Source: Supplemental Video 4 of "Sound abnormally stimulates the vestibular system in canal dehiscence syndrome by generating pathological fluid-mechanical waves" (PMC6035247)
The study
A hole in the bone around a semicircular canal can make people dizzy when they hear sound. The authors combine computer models with nerve recordings and fluid imaging in the lateral canal of anaesthetised, immobilised oyster toadfish (Opsanus tau). A piezo-driven glass pipette vibrates the membranous duct at auditory frequencies at the site of a simulated dehiscence.

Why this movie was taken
It is raw imaging for particle imaging velocimetry in the ampulla. One-micron fluorescent microspheres (bright specks), mixed with fluorescent dextran, were injected into the endolymph through a small hole, then sealed in. The cupula was detached at the ampulla apex to improve the view and leave a path over it. Labels mark the cupula (top) and ampulla apex (bottom); the paper does not explain the dashed line. Single upright-microscope view, about 150 ms per frame; the last frame is stamped 43.35 s. No scale bar; the stimulus frequency and on/off times are not known from the text or the two frames seen.

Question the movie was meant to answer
Does auditory-frequency vibration of the duct affect the endolymph in the ampulla, and if so, how?

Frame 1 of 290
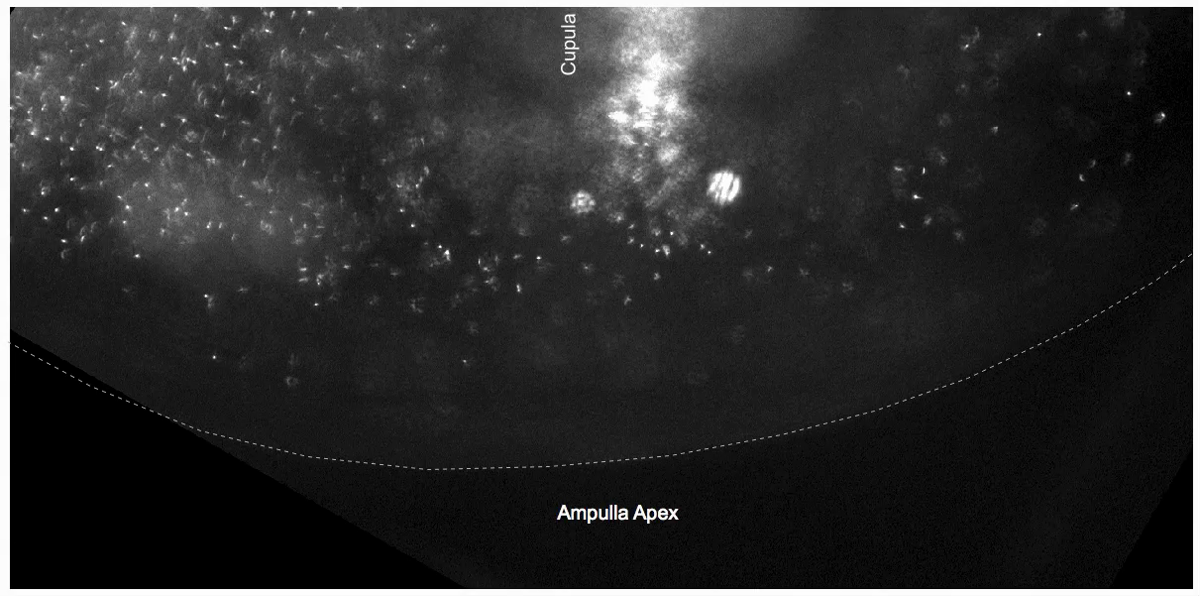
The ampulla is the swelling of the semicircular canal where head rotation becomes a nerve signal. When the head turns, endolymph lags behind the canal wall and pushes on the cupula, a gelatinous partition that normally spans the ampulla from the sensory crista to the apex. Its bending deflects the hair bundles embedded in its base, which changes afferent firing. Sound normally moves this fluid very little, because the bony canal gives acoustic pressure no easy outlet. A dehiscence provides one, and here a vibrating pipette on the membranous duct imitates its effect. The test is whether the endolymph merely oscillates with each cycle or is also driven into a steady drift, which could hold the cupula deflected as a rotation would.

At this moment the microspheres show where the fluid can be tracked: they crowd the endolymph on one side of the cupula and are sparse on the other, probably reflecting where they were injected. The cupula's free edge shines, probably from trapped beads or dextran, and stops short of the dashed curve, which is probably the apical wall. Scattered beads in that gap mark the path opened by detachment, absent in an intact ampulla. One frame cannot show whether the endolymph is moving or whether vibration has begun.

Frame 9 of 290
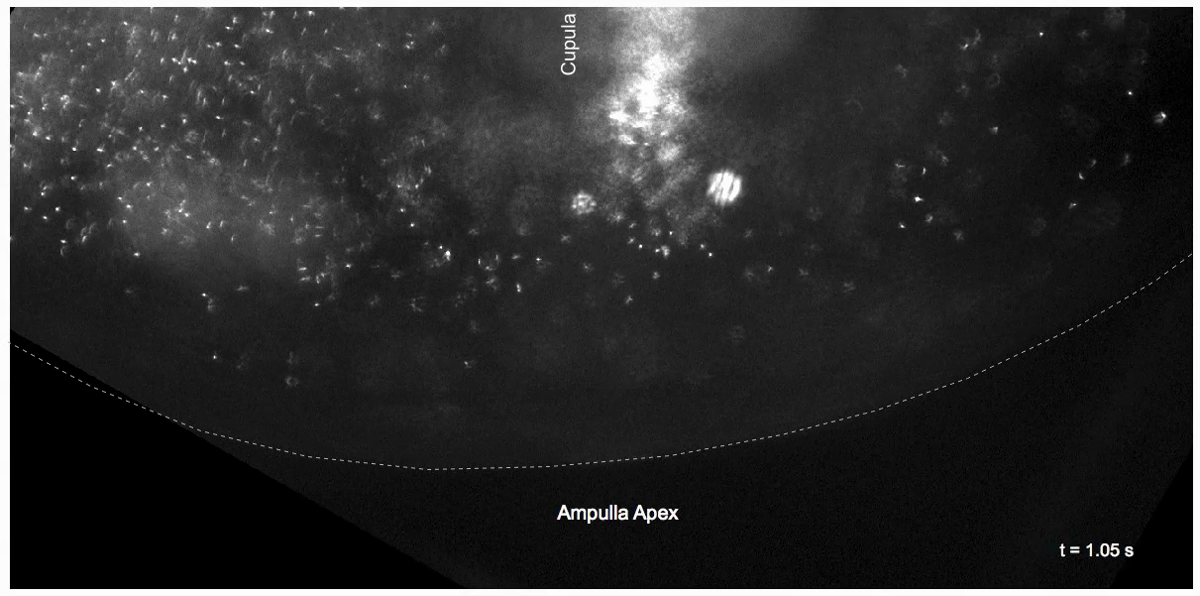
The endolymph is essentially at rest on average over this first second. Microspheres on both sides of the cupula, and those in the gap at the apex, keep almost the same positions. The few that shift do so by tiny amounts in differing directions, with no shared drift along the canal or through the gap. Diffusion of micron-sized beads would probably account for such jitter. The cupula's free edge also stays put, so no visible steady pressure difference is pushing it to one side.

This stillness argues against a fast leftover current from the injection or a leak at the sealed hole, making it a useful baseline for any later flow. It does not show whether the pipette is vibrating: each frame lasts longer than many auditory cycles, so a small back-and-forth motion would be averaged out, and a steady flow could still be too slow to see or not yet started.

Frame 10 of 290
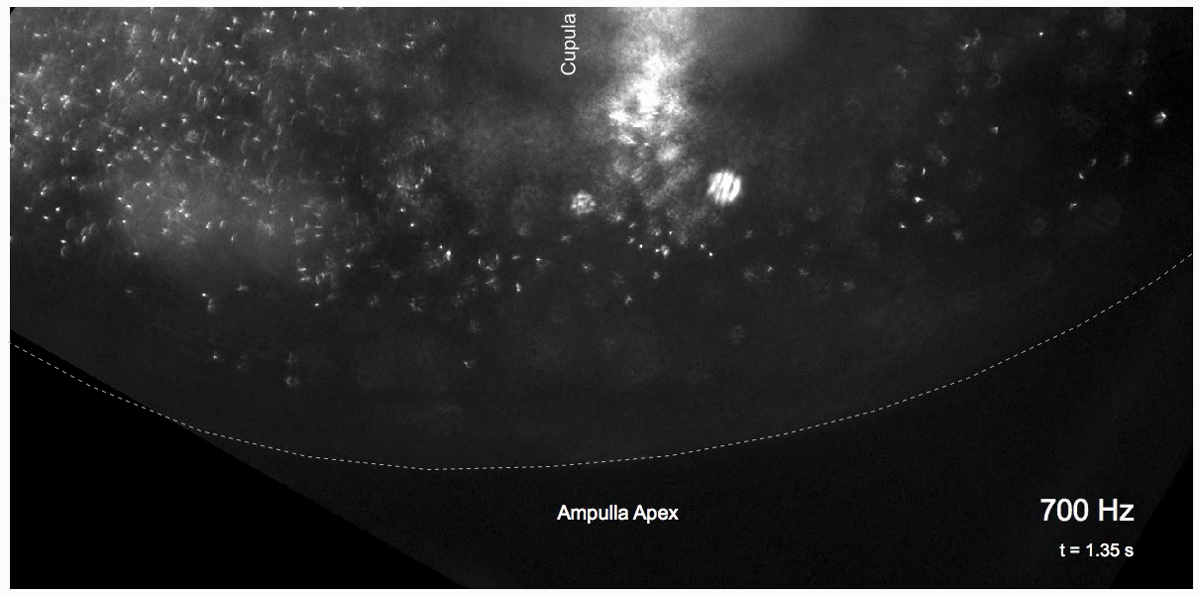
The duct is now probably being vibrated: a 700 Hz label appears between 1.05 and 1.35 s, most likely marking stimulus onset. The quiet first second therefore looks like a true pre-stimulus baseline, settling the earlier doubt about whether the pipette was already running.

The endolymph has not visibly responded yet. Microspheres on both sides of the cupula and in the gap at the apex hold their positions, and the cupula's free edge has not shifted. Each exposure averages about a hundred cycles at this frequency, so back-and-forth motion would appear as streaked beads; none are evident, so any oscillation here is probably too small to resolve.

This rules out a large, immediate jump of fluid or cupula at onset, but not a steady flow. A drift arising from slight asymmetry in each cycle would need time for momentum to spread through the fluid and for beads to travel a visible distance, and vibration may have begun only just before this frame.

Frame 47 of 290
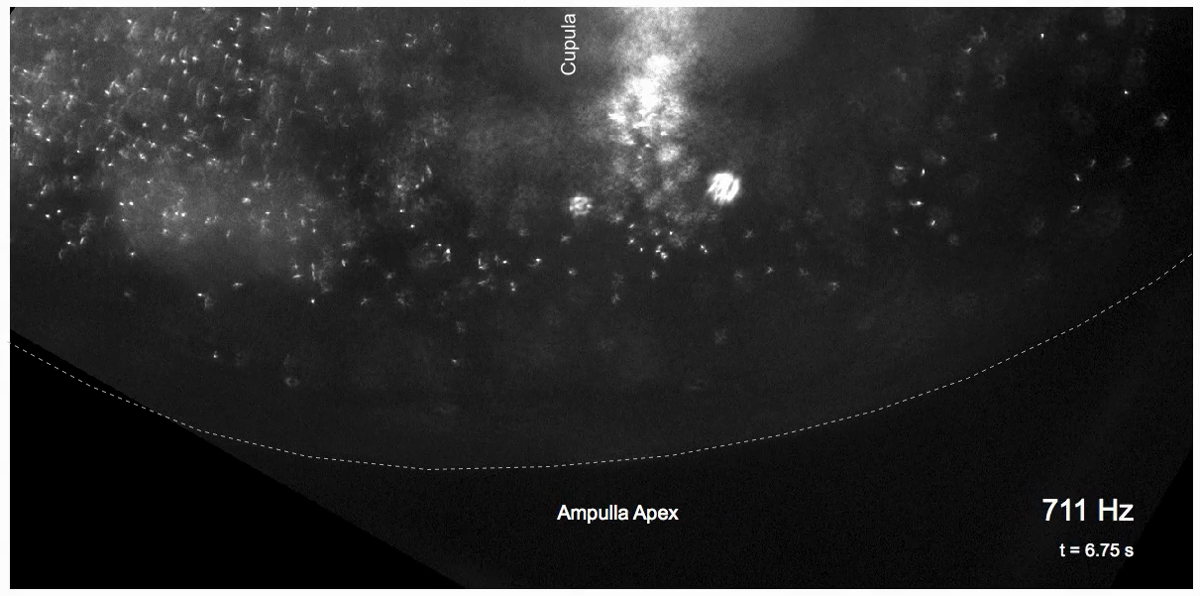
The endolymph responds to 700 Hz with a weak net drift over the cupula toward the bead-rich side. The drift is fastest about half a second to a second after the label appears, when gap beads, the fringe of the bead-rich pool and the cluster beside the cupula all edge the same way. It then weakens to a slow creep that adds up over the next few seconds. Random diffusion would not give a shared direction. Beads deeper in the bead-rich side barely move, and the sparse-side beads shift little, mostly toward the apex. That fits fluid speeding up as it squeezes through the narrow gap, where a modest pressure difference across the cupula would show first. The main cupular mass does not visibly bend, perhaps because the gap relieves that pressure.

The onset soon after the label favours the vibration as the cause, in which case its cycles pump slightly more fluid one way than the other. The movement is tiny, so a small shift of the duct as the pipette started cannot be excluded. The drive changes to 711 Hz between 4.05 and 4.95 s, with no abrupt change in the creep, so tuning cannot yet be judged.

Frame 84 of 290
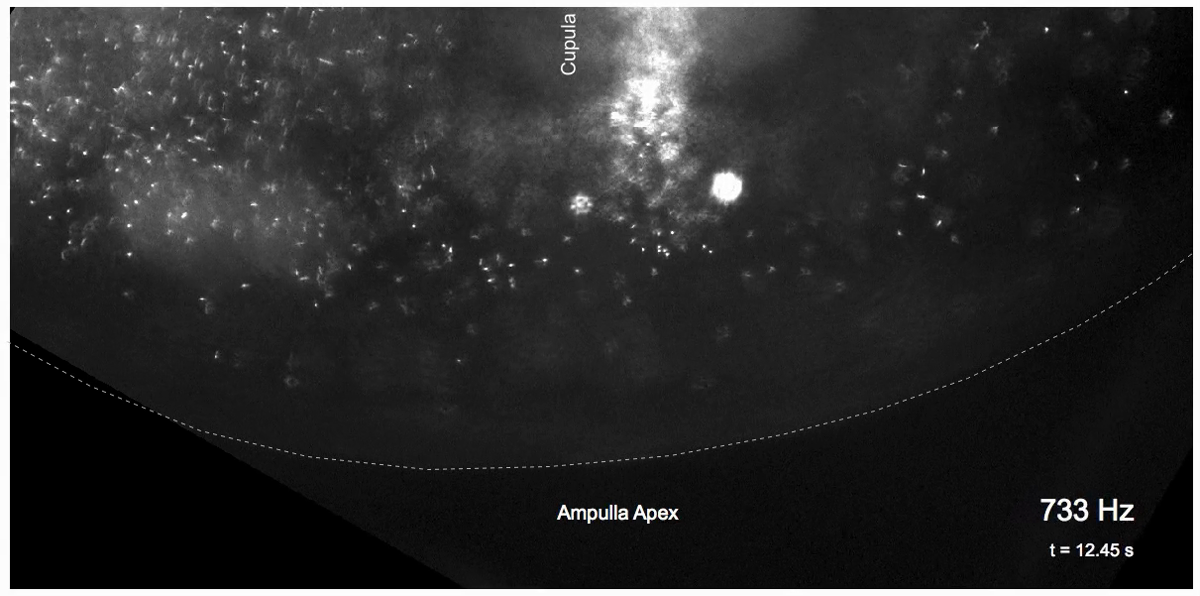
The endolymph starts to flow toward the sparse side, opposite to its earlier creep, almost as soon as the drive reaches 733 Hz. Through 711 and 722 Hz the fluid nearly stalls: most gap beads barely move, so the creep toward the bead-rich side did not build into a sustained current. The drive steps to 733 Hz between 10.65 and 11.55 s, and within about half a second the bead-rich pool, the gap and the fluid beyond the cupula all begin to move together, still gaining speed at 12.45 s. Beads nearest the apical wall barely move, as expected where viscosity holds fluid to the wall.

A constant leak should not reverse with the stimulus, so this points to pumping that depends on frequency. Changing drive frequency probably alters how duct wall and fluid waves combine, and hence the net push. The large bright cluster and the main cupular mass take a first, very small step the same way, as if the cupula is starting to be pushed. The large cluster also changes appearance, so some movement in depth may contribute. Only continued travel would establish steady flow.

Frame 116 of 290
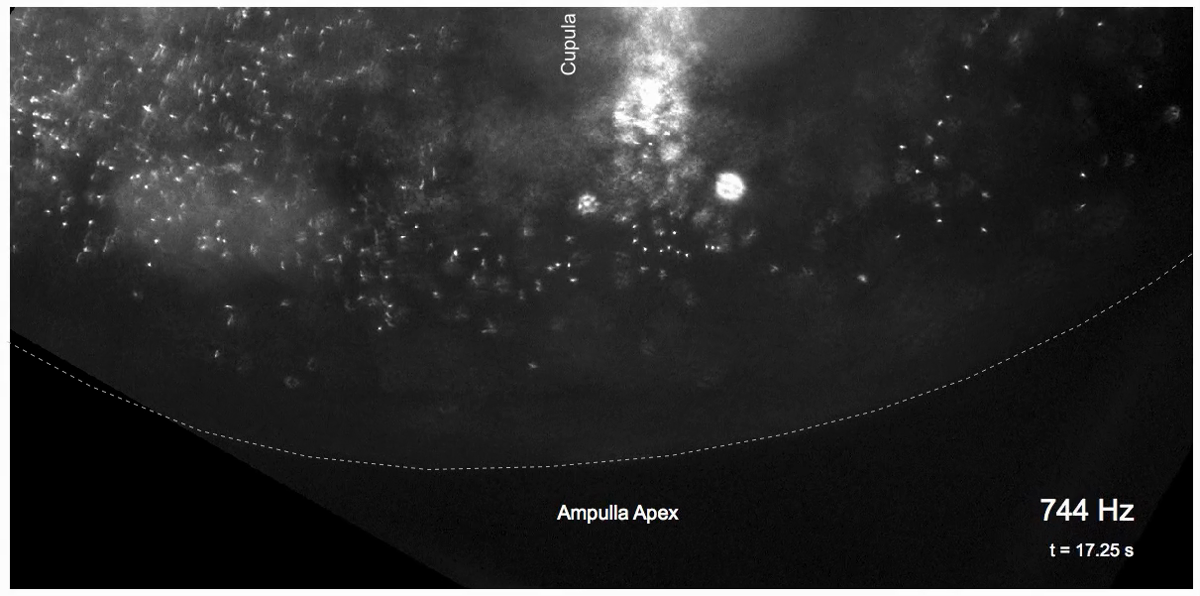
The endolymph is now streaming over the cupula toward the sparse side, so the reversal suspected in the last note was the start of a real current. Several microspheres in mid-gap and on its bead-rich approach keep travelling the same way for nearly five seconds, too far and too consistently for diffusion or a passing focus shift. Beads by the cupula's free edge move much less, and those nearest the apical wall hardly at all, as expected for viscous fluid held back by surfaces.

The current gains speed through 733 Hz. After the step to 744 Hz, between 13.95 and 14.85 s, it persists but the bead-rich pool loses roughly a third of its speed, so 744 Hz probably drives less well than 733 Hz. Vibration is probably being rectified into net pumping, though only a stop when the drive ends would exclude a slow leak.

The main cupular mass and the clusters at its edge have shifted slightly the same way, by only a few per cent of the width of the cupula's bright core, which is a small but shared deflection. In an intact ampulla, where fluid cannot bypass the cupula, such pumping would probably bend it more and mimic rotation.

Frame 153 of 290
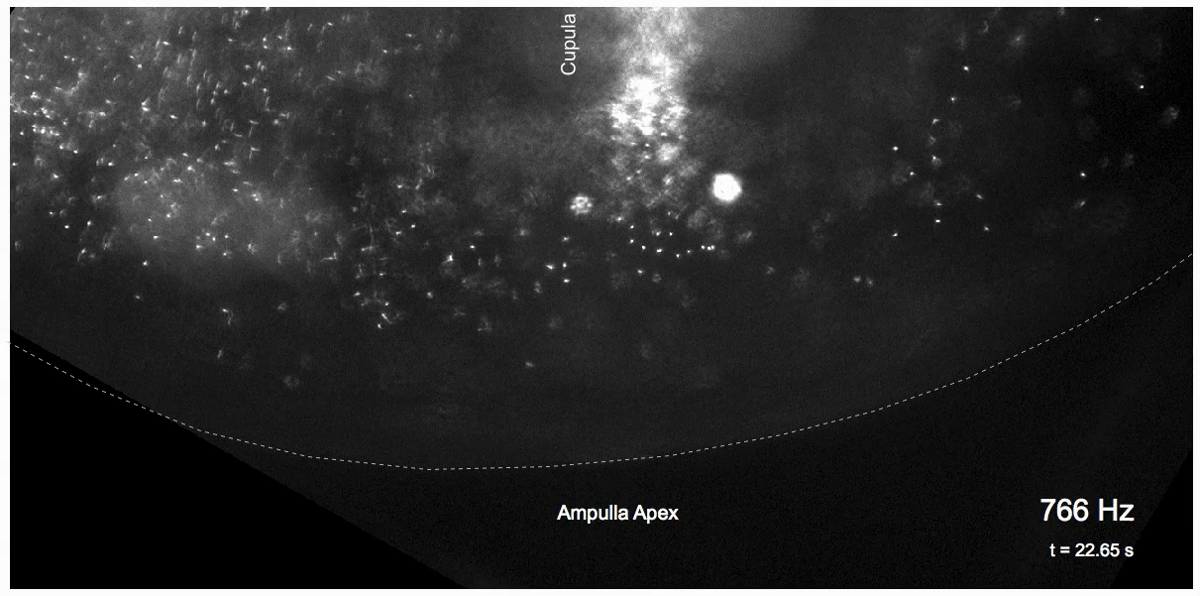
The endolymph stops streaming toward the sparse side and is then driven back, both in step with the drive frequency. After the step to 755 Hz, between 17.25 and 18.15 s, the current dies within about a second. From about 19 s the bead-rich pool, the gap beads and the fluid beyond the cupula all move toward the bead-rich side, and this return keeps gaining speed until about 21 s, reaching nearly half the pool's earlier forward peak. Within about a second of the step to 766 Hz it has almost stopped, and at 22.65 s the fluid is near rest, with some gap beads close to where they began.

The growth of the back-flow while 755 Hz continues, and its collapse when 755 Hz ends, favour weak pumping in the opposite direction. Elastic recoil should be fastest at first and then fade, without regard to the next step. A constant leak would do neither. In other preparations with a dehiscence, the slow response of canal afferents also changes sign with sound frequency (PMC10294846).

The main cupular mass and the clusters beside its free edge move back too, almost to their starting positions. The cupula therefore follows the pressure both ways, probably by elastic return as the forward push ends, helped by the reverse push.

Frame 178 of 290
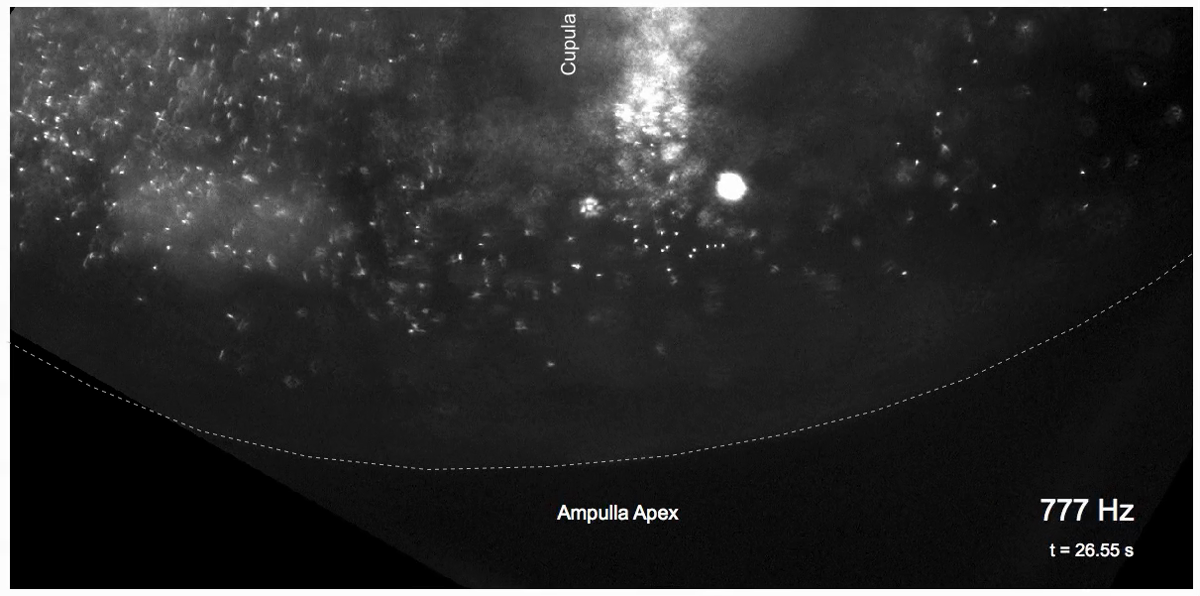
The endolymph is being driven over the cupula toward the sparse side again, and this current begins only after the drive steps to 777 Hz. Under 766 Hz, gap microspheres merely finish a tiny creep toward the bead-rich side. After the step, between 23.85 and 24.45 s, they turn and speed up, travelling farthest in the last 0.6 s. Beads on the bead-rich approach edge toward the apex while those beyond the cupula move away from it, so fluid arches around the cupula's edge; beads by the wall lag.

A second onset in the same direction after a near stall strengthens the case for frequency-dependent pumping with more than one effective band, probably set by how waves combine along the duct. The gradual build-up is too slow for the oscillation itself and probably reflects compliant walls and cupula being loaded.

Clusters at the cupula's edge shift the same way, but less than mid-gap beads, suggesting a small deflection. Slow displacement of the duct by the pipette remains possible.

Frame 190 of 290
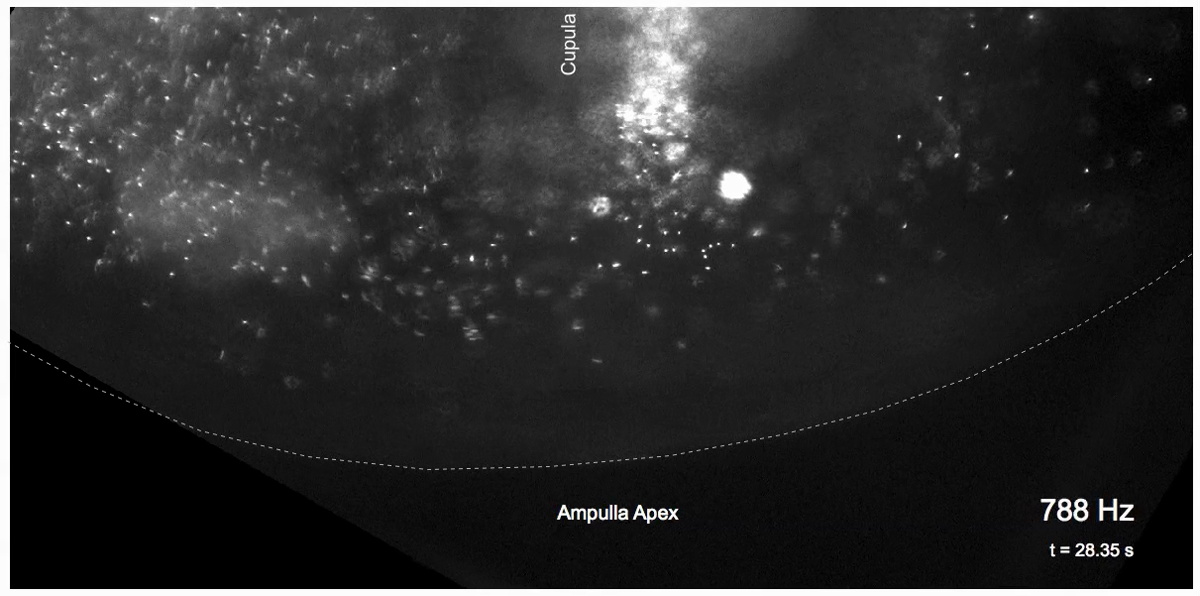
The endolymph is now being pumped over the cupula as a growing current toward the sparse side, clearly outrunning anything attached to the cupula. Flow rises quickly after the 777 Hz onset, then only slowly. After the step to 788 Hz, between 27.45 and 27.75 s, it speeds up again, the bead-rich pool gaining roughly a quarter within about a second. Both frequencies therefore pump the same way, but 788 Hz probably pumps harder, so the build-up is set at least partly by the drive and not only by slow loading of compliant walls and cupula.

The fluid follows the arched path described before: beads on the bead-rich side converge on the gap, and those beyond the cupula move away from the apex. Beads nearest the apical wall stay almost still. Such prolonged travel makes a single slow displacement of the duct by the pipette less likely, though continued creep is not excluded.

The main cupular mass, the large bright cluster and the compact beads off the tip all move farther toward the sparse side together, which is a small, growing deflection. The open gap probably spares the cupula most of the pressure that would bend it in an intact ampulla.

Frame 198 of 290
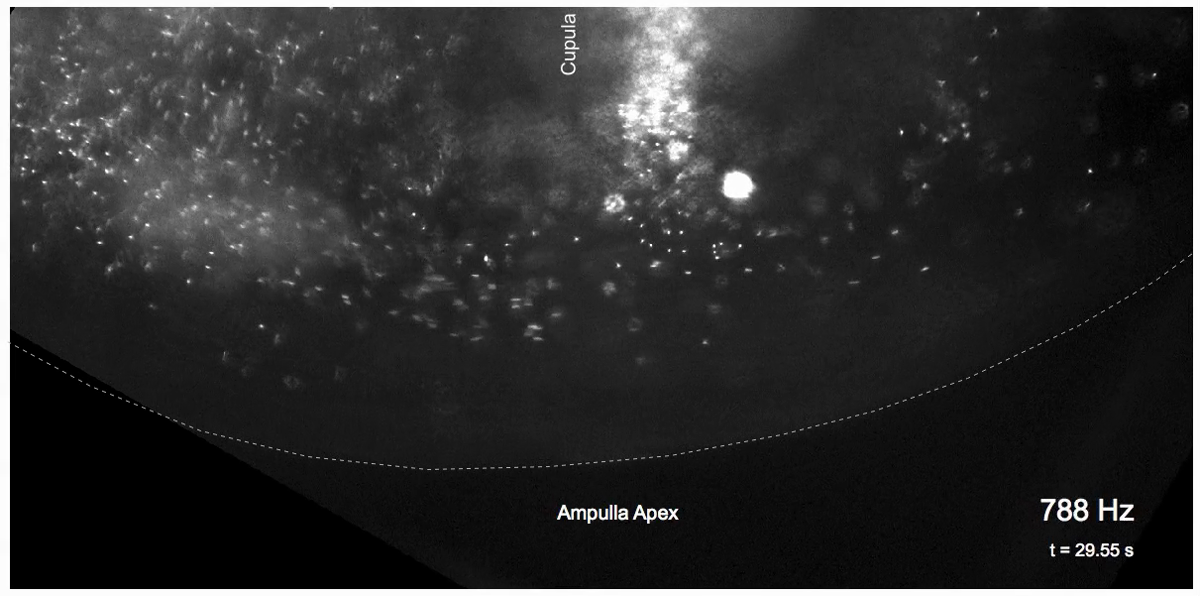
The endolymph is now in a well-developed current over the cupula toward the sparse side, still gaining speed slightly. The bead-rich pool speeds up by only about a tenth during 28.35–29.55 s. At constant 788 Hz, net pumping is probably approaching balance with viscous drag, after the faster rise just after the step.

The flow profile supports this: beads in mid-gap travel several times farther than those by the cupula's free edge, while those nearest the apical wall barely move, as expected when viscosity brakes fluid against both surfaces. The fastest beads are drawn out along the flow and slower ones less so, which fits drift during exposure rather than resolved oscillation.

The two clusters beside the cupula now separate in behaviour. The one on the bead-rich side moves several times farther than the large bright one, so slow near-edge fluid is probably carrying it. The large bright cluster instead keeps pace with the main cupular mass, which edges toward the sparse side at the same slow rate, so it is probably attached and reports true bending of the cupula.

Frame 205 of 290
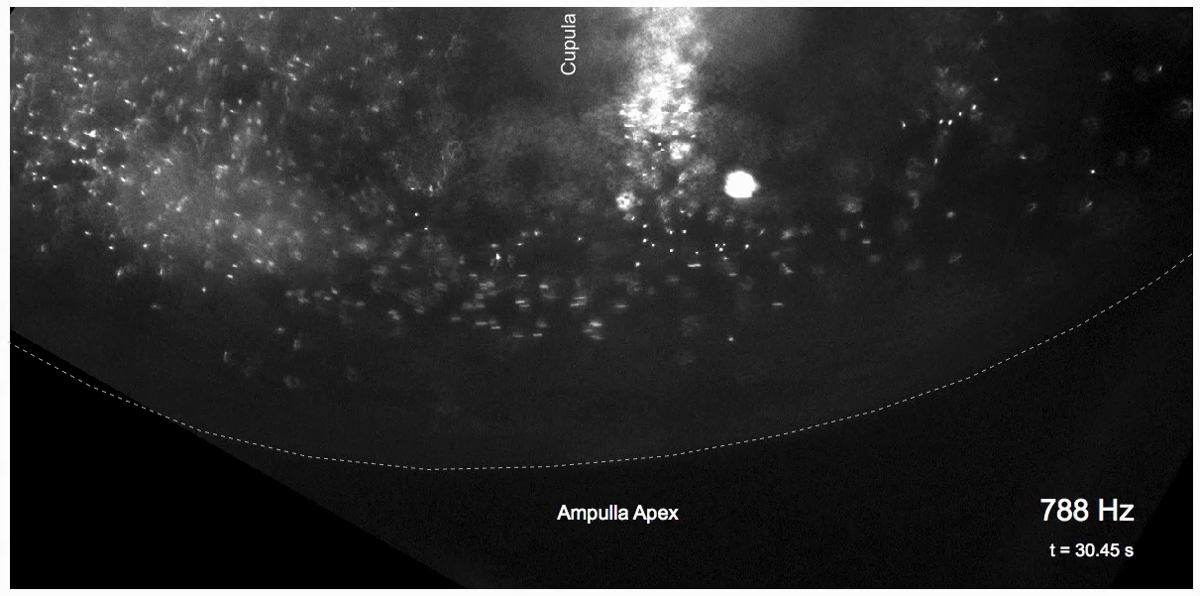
The endolymph keeps streaming over the cupula toward the sparse side, with little sign of building or decaying. The bead-rich pool advances by similar steps throughout 29.55–30.45 s, so at constant 788 Hz the net drive is probably balanced by viscous drag. A brief push, such as elastic recoil, would be expected to fade.

The current is sharply sheared beneath the cupula. Streaked beads slip past a scatter of compact beads just off its bright tip that move many times more slowly, and beads nearest the apical wall stay put. The slow group creeps at nearly the same pace as the main cupular mass, which suggests it is trapped in clear cupular gel. If so, the true free edge lies closer to the apex than the shining border I used earlier, and the open channel is narrower, although beads at different depths could look similar.

The cluster on the bead-rich side creeps onward at a small fraction of mid-gap speed, while the main cupular mass and the large bright cluster move together more slowly still. Since the 777 Hz onset the cupula has been carried about a fifth of its bright core's width toward the sparse side, so sustained pumping is bending it gradually even though fluid can escape through the gap.

